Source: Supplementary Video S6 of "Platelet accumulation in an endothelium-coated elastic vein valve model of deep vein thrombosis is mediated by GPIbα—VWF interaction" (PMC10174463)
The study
The authors built a microfluidic vein-on-a-chip with a flexible PEGDA hydrogel valve inside a PDMS channel, coated walls and leaflets with human umbilical vein endothelial cells (HUVECs), and perfused it with human blood in a pulsatile, vein-like flow (0 to 120 mbar at 1 Hz against constant backflow, 37°C) to study platelet deposition on the valve leaflets.

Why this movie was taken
It tests a blocker of the interaction between platelet GPIbα and the A1 domain of von Willebrand factor. Human platelets not activated by any agonist were treated with OS-1 peptide (12 µM, 5 min), labelled with Calcein Red-Orange (bright signal in this greyscale movie), returned to citrated whole blood and perfused through a symmetrical valve (both leaflets flexible, though not equally). Single panel showing the two leaflets, their tips and the sinus space behind them. Printed clock 00:00 to 05:00 min; 386 frames, so about 0.8 s apart if evenly spaced. Scale bar 100 µm.

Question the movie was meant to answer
Do OS-1-treated resting platelets deposit on the valve leaflets under pulsatile flow, and if so where, when and how much?

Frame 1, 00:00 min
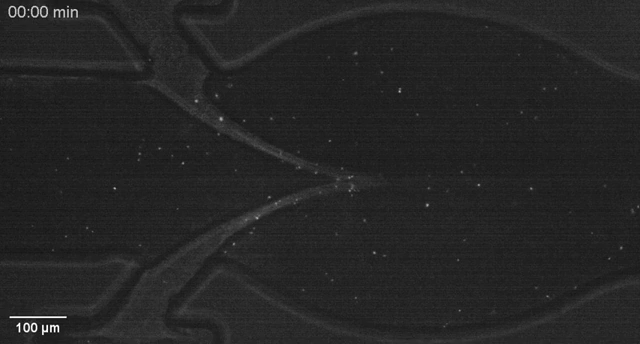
Two hydrogel leaflets, coated with HUVECs, form a one-way venous valve: forward pressure pushes their tips apart, and backflow swings them together and fills the sinus pockets behind them. Here the tips meet or nearly meet downstream, so the valve is closed or close to it in its 1 Hz cycle. The leaflets differ in shape, one slender and nearly straight, the other broader at its base and more curved, so they probably bend and load their endothelium unequally.

Resting platelets normally catch on a surface through GPIbα, which grips the A1 domain of von Willebrand factor once flow or stretch has unfolded it; endothelial cells can supply that factor. OS-1 occupies GPIbα and blocks this grip, so the movie asks whether deposition still occurs without it. Citrate binds calcium, which limits thrombin generation and weakens integrin-based aggregation.

Calcein-loaded platelets appear as single, scattered points in the inflow channel and sinuses; red cells and unlabelled platelets are unseen. A few already lie along both leaflets, with a small cluster at the tips, so the starting point is not empty. One frame cannot separate attached platelets from passing ones or those momentarily trapped between closing tips. No sizeable aggregate is present.

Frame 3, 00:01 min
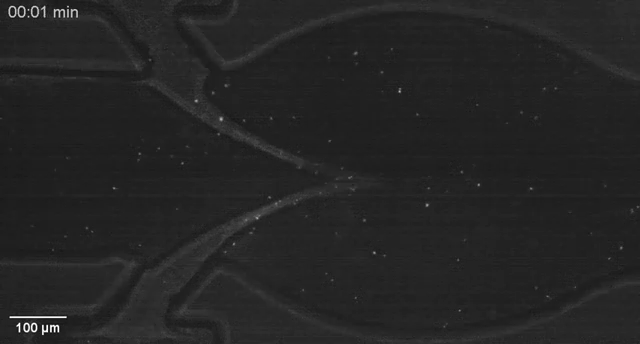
The platelets and the leaflets are standing still, so the pump has probably not yet set the blood moving. Across the inflow channel, both sinuses and the leaflets, most points return to within about 1 µm of their first positions, and the space between the leaflets does not change. Even platelets in mid-channel stay put. In resting blood a suspended platelet hardly moves, so stillness cannot tell attached cells from free ones, and my first question about which points are attached stays open.

The leaflets rest with their tips together, which is probably the near-unloaded shape of the hydrogel. The tip cluster gains no platelets; its slight dimming comes with an overall smoothing of the image, so it is no evidence of loss. Nothing here yet tests OS-1, because platelets have not been made to pass the leaflets under flow.

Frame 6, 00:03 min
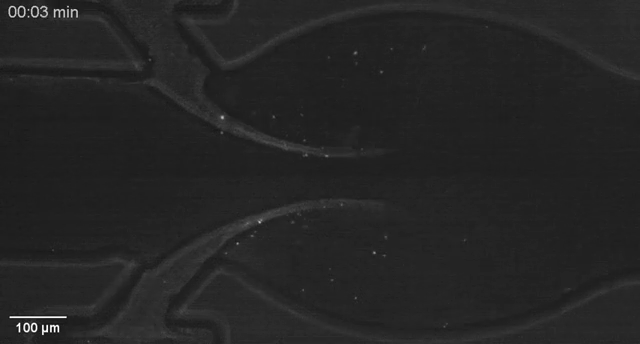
The valve has opened: by 00:02 forward pressure has pushed the leaflets apart in a single frame step, and at 00:03 they still bow toward their sinuses with a gap of roughly 90 µm. The slender leaflet swings farther, as expected if it is more compliant. The aperture hardly changes over the next frames, so forward pressure is probably being held.

Every labelled platelet in the inflow channel and nearly every one in the central stream disappears as the valve opens. They were probably suspended in resting blood, and are now either carried off or moving too fast to register as points. Platelets deep in the sinuses largely remain, with a few drifting or disappearing, consistent with slow, sheltered flow there; attachment is not required.

Several platelets stay on the moving leaflets, including a pair apparently on the slender leaflet's lumen-facing side, so these are the better candidates for adhesion. The tip cluster disperses as the tips part, and no clear deposit grows. Early retention despite OS-1 could reflect other receptors or incomplete blockade.

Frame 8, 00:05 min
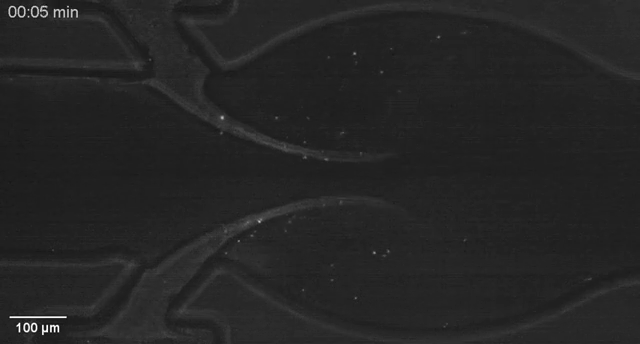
The valve stays open but narrows slightly. By 00:05 both leaflets have relaxed inward, reducing the narrowest gap by roughly 10 µm, and the slender leaflet moves farther, as its greater compliance predicts. Falling forward pressure would let the elastic hydrogel recoil in this way.

The lumen-facing pair on the slender leaflet travels inward with it, as does a platelet nearer its tip. Keeping their places on a moving surface beside the main stream strengthens the case that these few are attached, although their receptor is unknown.

The sinus platelets now separate into two groups. Some drift, including two behind the slender leaflet that move about 7 and 20 µm downstream and one behind the broader leaflet that moves about 35 µm deeper into its sinus, showing slow recirculation. Others stay fixed beside them, so sheltered flow alone, as I suggested earlier, is not enough; they are probably held or settled on the floor or roof. No leaflet deposit visibly grows.

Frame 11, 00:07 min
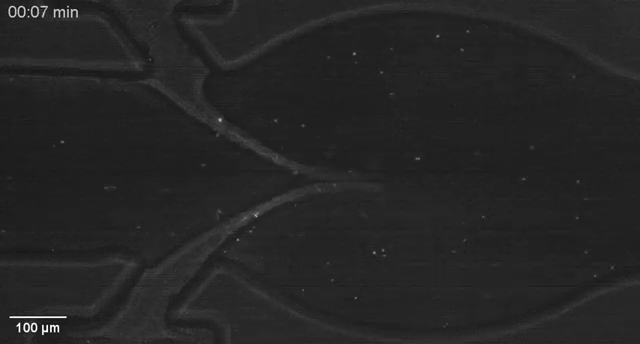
The valve closes: the leaflets swing together in order from 00:05, half-narrowed by 00:06 and touching or nearly so at 00:07. The slender leaflet straightens and travels farthest. Falling forward pressure lets the elastic hydrogel recoil, and backflow probably finishes the job, since free platelets slip upstream by roughly 10-15 µm between the last two frames. Opening took one frame step, whereas closing passes smoothly through about four. In a valve pulsed at 1 Hz, so smooth a sequence probably follows a single closure, which would put the frames much less than 0.8 s apart and make the printed seconds overstate its length.

Platelets reappear as discrete points in the inflow channel and downstream of the tips as flow slows. Many were therefore probably still passing through the open valve, only too fast to register.

The lumen-facing pair rides the slender leaflet inward. One remains visible beside the contact zone, while the other is obscured near the meeting tips, so its retention is uncertain. Platelets nearer both leaflet bases persist, but closure brings no visible aggregate.

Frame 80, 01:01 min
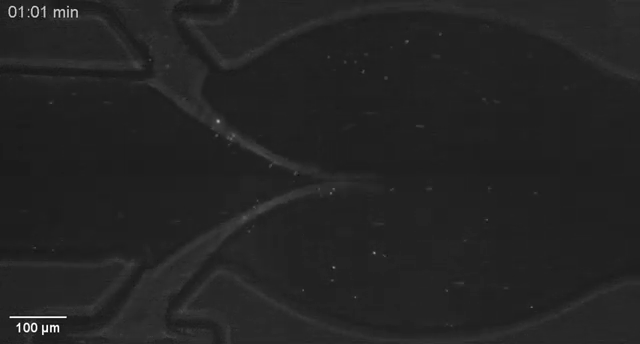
After about a minute by the printed clock, the valve carries only a few single platelets on its leaflets. On the slender leaflet's lumen side, a small group of two or three now sits just downstream of the bright platelet near its base, with two more spaced along the distal half; the farther of these has kept its place since the first opening. All keep their places as the leaflet swings open and shut, so they are probably attached rather than trapped by closure. The new group appears between two frames at 00:31, when free platelets in the sinuses also change places all at once. The film probably joins separate recordings there, so the captures themselves were not seen.

The broader leaflet carries about three near its tip on the sinus side, where faint specks were already visible, and keeps a pair farther back beside its sinus face. Its brightest mid-leaflet platelet is gone or much dimmer after the same jump. Deposition is therefore sparse and possibly partly reversible, and arrivals have not recruited visible clusters. That fits OS-1 blocking most GPIbα capture, with remaining contacts perhaps made by other receptors, but citrate could also limit growth.

Behind the broader leaflet, one platelet drifts and then pauses beside long-stationary neighbours. A pause within the beat need not mean that it has settled.

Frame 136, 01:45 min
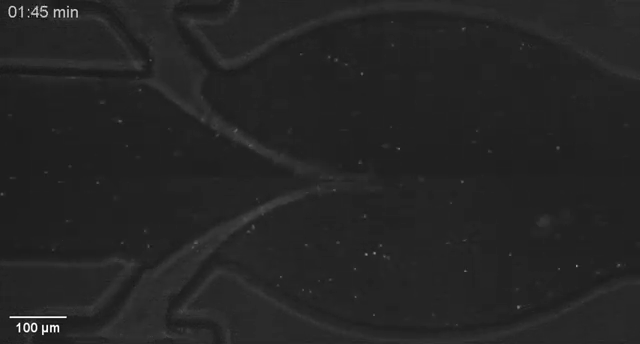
The leaflets still hold only a sparse set of single platelets, and some of those contacts turn over. The brightest platelet near the slender leaflet's base vanishes between two frames at 01:03. Free platelets throughout the sinuses jump to new places in the same step, as they do again at 01:35, so the recording probably skips time there and the release itself went unseen. Detachment is the likely reading, because neighbours on that leaflet keep their places. About six others, on both faces of the slender leaflet, hold their spacing as it opens and closes, so they are probably attached. The broader leaflet retains several near its tip and a pair on its sinus side, which swings with it by about 20 µm. None has gathered a clump, consistent with OS-1 limiting recruitment, with citrate still a possible contributor.

In the deep sinus behind the broader leaflet, about five platelets have held exactly the same positions through every beat since the start, so they are probably fixed to the floor or roof, while others circulate past them. A larger bright body also lay still there from 01:03 to 01:35 and is gone afterwards. Around closure a different, blurred body drifts upstream through that sinus; it could be a loose platelet clump out of focus or another cell, but it is not a leaflet deposit.

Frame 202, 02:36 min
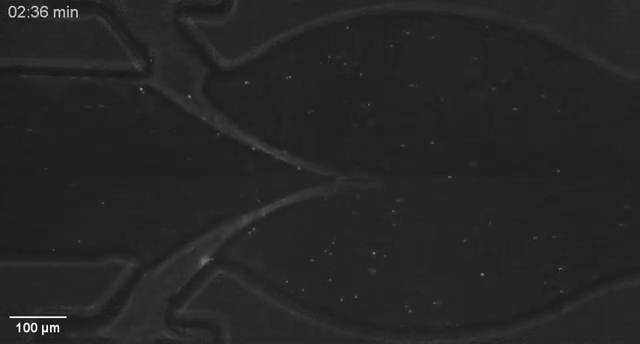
The broader leaflet now carries its first large body. A single platelet has sat in the sheltered corner near its base, on the sinus side, since 02:07. As the valve opens at 02:25, a bright body roughly 15 µm across joins it there within one to three frames. It holds through opening and closing, so it is probably lodged or attached. By 02:36 its peak brightness has fallen by about half while its bright area has roughly doubled, perhaps from spreading, loosening, dye loss or a focus change. So sudden an arrival suggests a clump already formed elsewhere, possibly in the slow sinus flow, or another dye-containing cell, rather than platelets recruited one by one. It therefore does not show OS-1 failing.

Elsewhere deposition remains sparse. Three or so single platelets ride the slender leaflet's lumen face, and the pair behind the broader leaflet persists, neither recruiting visible neighbours. In the deep sinus, the bright platelet and several dimmer ones stay exactly where they were while free platelets come and go around them.

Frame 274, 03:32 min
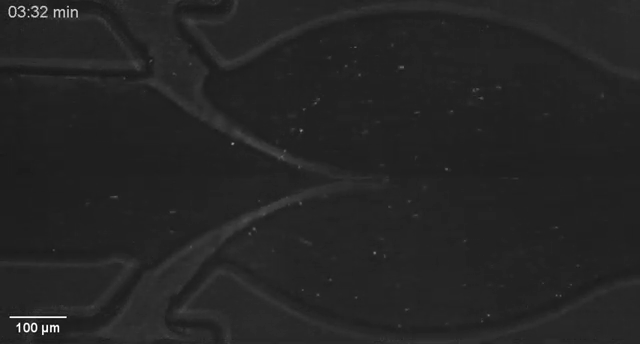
The large body at the base of the broader leaflet does not last: it is gone at 02:39, leaving that sheltered corner without a visible deposit. It was at most a temporary hold. Free platelets change places all over the field in the same step, so its release fell in a gap in the recording.

Single-platelet contacts keep turning over across such gaps. After 02:39 the slender leaflet's lumen face carries a bright new platelet, which swings with it by about 25 µm, and the pair behind the broader leaflet has become three. After the next jump, at 03:11, the third is gone, an older platelet near the slender leaflet's base is lost, and the broader leaflet gains one distally. Farther along the slender leaflet, a newcomer beside a platelet held since 01:35 makes a tight group of two or three that survives the beats, the nearest thing to recruitment so far. Such slow, partly reversible gain fits OS-1 blocking GPIbα capture, although citrate may also limit growth.

For three beats from about 03:14 the slender leaflet closes about 10 µm less far, perhaps from weaker backflow, and the riders stay on. Behind it, several platelets drift downstream together by 20-35 µm as the valve opens, then slip partly back on closure. They are therefore suspended in slow, oscillating sinus flow, not deposited.

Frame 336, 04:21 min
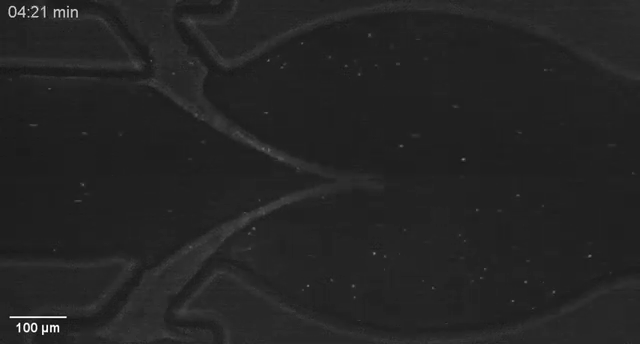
Platelets still touch down on the leaflets despite OS-1, and one brief contact is now seen from start to finish. At 03:52 a bright body lands on the distal half of the slender leaflet, beside the platelet that has been there from the start. It rides through the opening, then slips off into the lumen at 03:58 as the leaflets come together, so it held for less than one beat. Around 04:00 two platelets join the pair on the broader leaflet's sinus side, but both have left by 04:15.

Other changes fall where the recording jumps. At 03:43 the bright arrival on the slender leaflet's lumen face vanishes, with the sinus-side member of the tight group, so my hint of recruitment there weakens. By 04:17 two new platelets sit about 35 and 50 µm upstream of that group's remnant. They ride through opening and reclosure, so they are probably attached, but the step at 04:15 hides when in the beat they were caught.

The leaflets look grainier from 04:08, but the fixed channel walls turn grainy in the same frame, so this reports the image and not faint platelets or dye uptake by HUVECs. No sizeable aggregate forms, consistent with limited GPIbα capture, with citrate a possible contributor.

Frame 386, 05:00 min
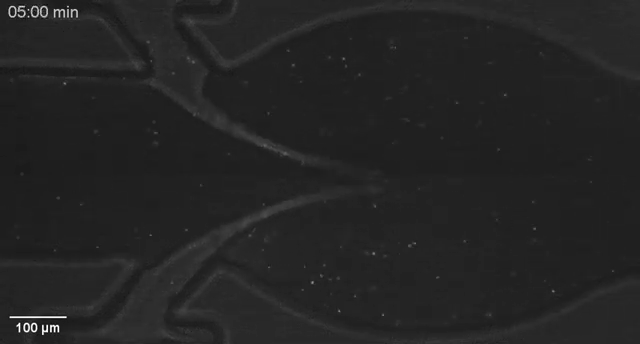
After five minutes by the printed clock, OS-1-treated platelets have left sparse contacts on the leaflets but no sizeable aggregate. The clearest group is a row of three, roughly 50 µm apart, on the slender leaflet: the outermost has been there since the start, the middle one since 02:39, and the innermost since about 04:15. They keep their spacing through closure, the abrupt opening near 04:57 and the return towards closure by 05:00, so they are probably attached. A brighter streak about 50 µm long runs between the inner two, perhaps from faint platelets or from a change in focus or image quality.

The pair behind the broader leaflet also rides with it and gains no clump; one member has looked dimmer and drawn out since a jump in the recording at 04:47. In the deep sinus, about five platelets stay exactly where they were at the start while others drift past, so supply continues with little capture.

This limited deposition fits blocked GPIbα–von Willebrand factor binding, with other receptors or incomplete blockade sustaining the few contacts. Without an untreated comparison here, and with citrate present, the movie cannot measure OS-1's share.

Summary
Two HUVEC-coated hydrogel leaflets act as a one-way valve. Forward pressure bends them into their sinuses, and elastic recoil, probably helped by backflow, brings them together. Blood and leaflets stand still at first; by 00:02 the valve opens, closes again by 00:07, and then beats until 05:00, the slender leaflet swinging farther. It opens within about one frame and closes over about four. Unbound platelets vanish in the fast stream and oscillate slowly in the sinuses.

OS-1 should prevent GPIbα from gripping von Willebrand factor. A few platelets nevertheless lie on the leaflets from the start, and some ride with them to the end: one far along the slender leaflet and a pair beside the broader leaflet's sinus face. Others come and go singly, mostly across jumps in the recording. A large body lands at the broader leaflet's base at 02:25 and is gone at 02:39; a bright body touches the slender leaflet from 03:52 to 03:58 and slips off as the valve closes. At 05:00 the slender leaflet holds a row of three platelets and the broader one its pair. No sizeable leaflet aggregate persists.

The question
The movie answers this partly. OS-1-treated resting platelets do deposit, but sparsely, and some contacts are lost. They sit on both leaflets, mainly as single cells. About eight distinct riders are countable in the first stretch and roughly ten to thirteen in later ones, with no upward trend after the first minute; the faint texture of the leaflets prevents an exact count. The most durable contacts predate the recording, so lasting new deposition amounts to only a few cells. In the paper's untreated movie on a symmetrical valve (Video S1), bright masses cover both distal leaflets by about 01:18, and nothing here approaches that. The contrast fits GPIbα blockade, but display and device differ and citrate is present, so one pair of movies cannot fix OS-1's share.

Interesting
1. About five platelets behind the broader leaflet hold the same places from 00:00 to 05:00 while neighbours drift. They probably adhere to the channel floor or roof, where shear is low. Persistence is certain; identity and adhesion are not. Confocal tracking with CD41 labelling, with and without integrin blockade, would test this.

2. Contacts are not confined to the tips or to one face. The slender leaflet's are mostly lumen-facing and the broader leaflet's most lasting pair is on its sinus side, though each also carries platelets on or near its other face. Unequal bending could alter local shear or endothelial von Willebrand factor. Confidence is low because contacts are few. Equal-stiffness leaflets, stained for the factor, would help.

3. The valve repeats about every 10 frames, and every 41 frames, about four beats, the free platelets jump to new places. The film is therefore probably a set of short bursts joined together. At 1 Hz the frames would be about 0.1 s apart, with opening near 0.1 s and closing near 0.4 s, and the printed clock would be right only across the gaps. Companion movies with other printed steps also show about 10 frames per beat. Most gains and losses of leaflet platelets fall in the gaps, so attachment and detachment rates cannot be read here. The slender leaflet's inward stroke also shrinks by about 10 µm for three beats near 03:14-03:36, perhaps from weaker backflow. Continuous fast imaging with pressure recording would show when in the beat platelets are caught and released.

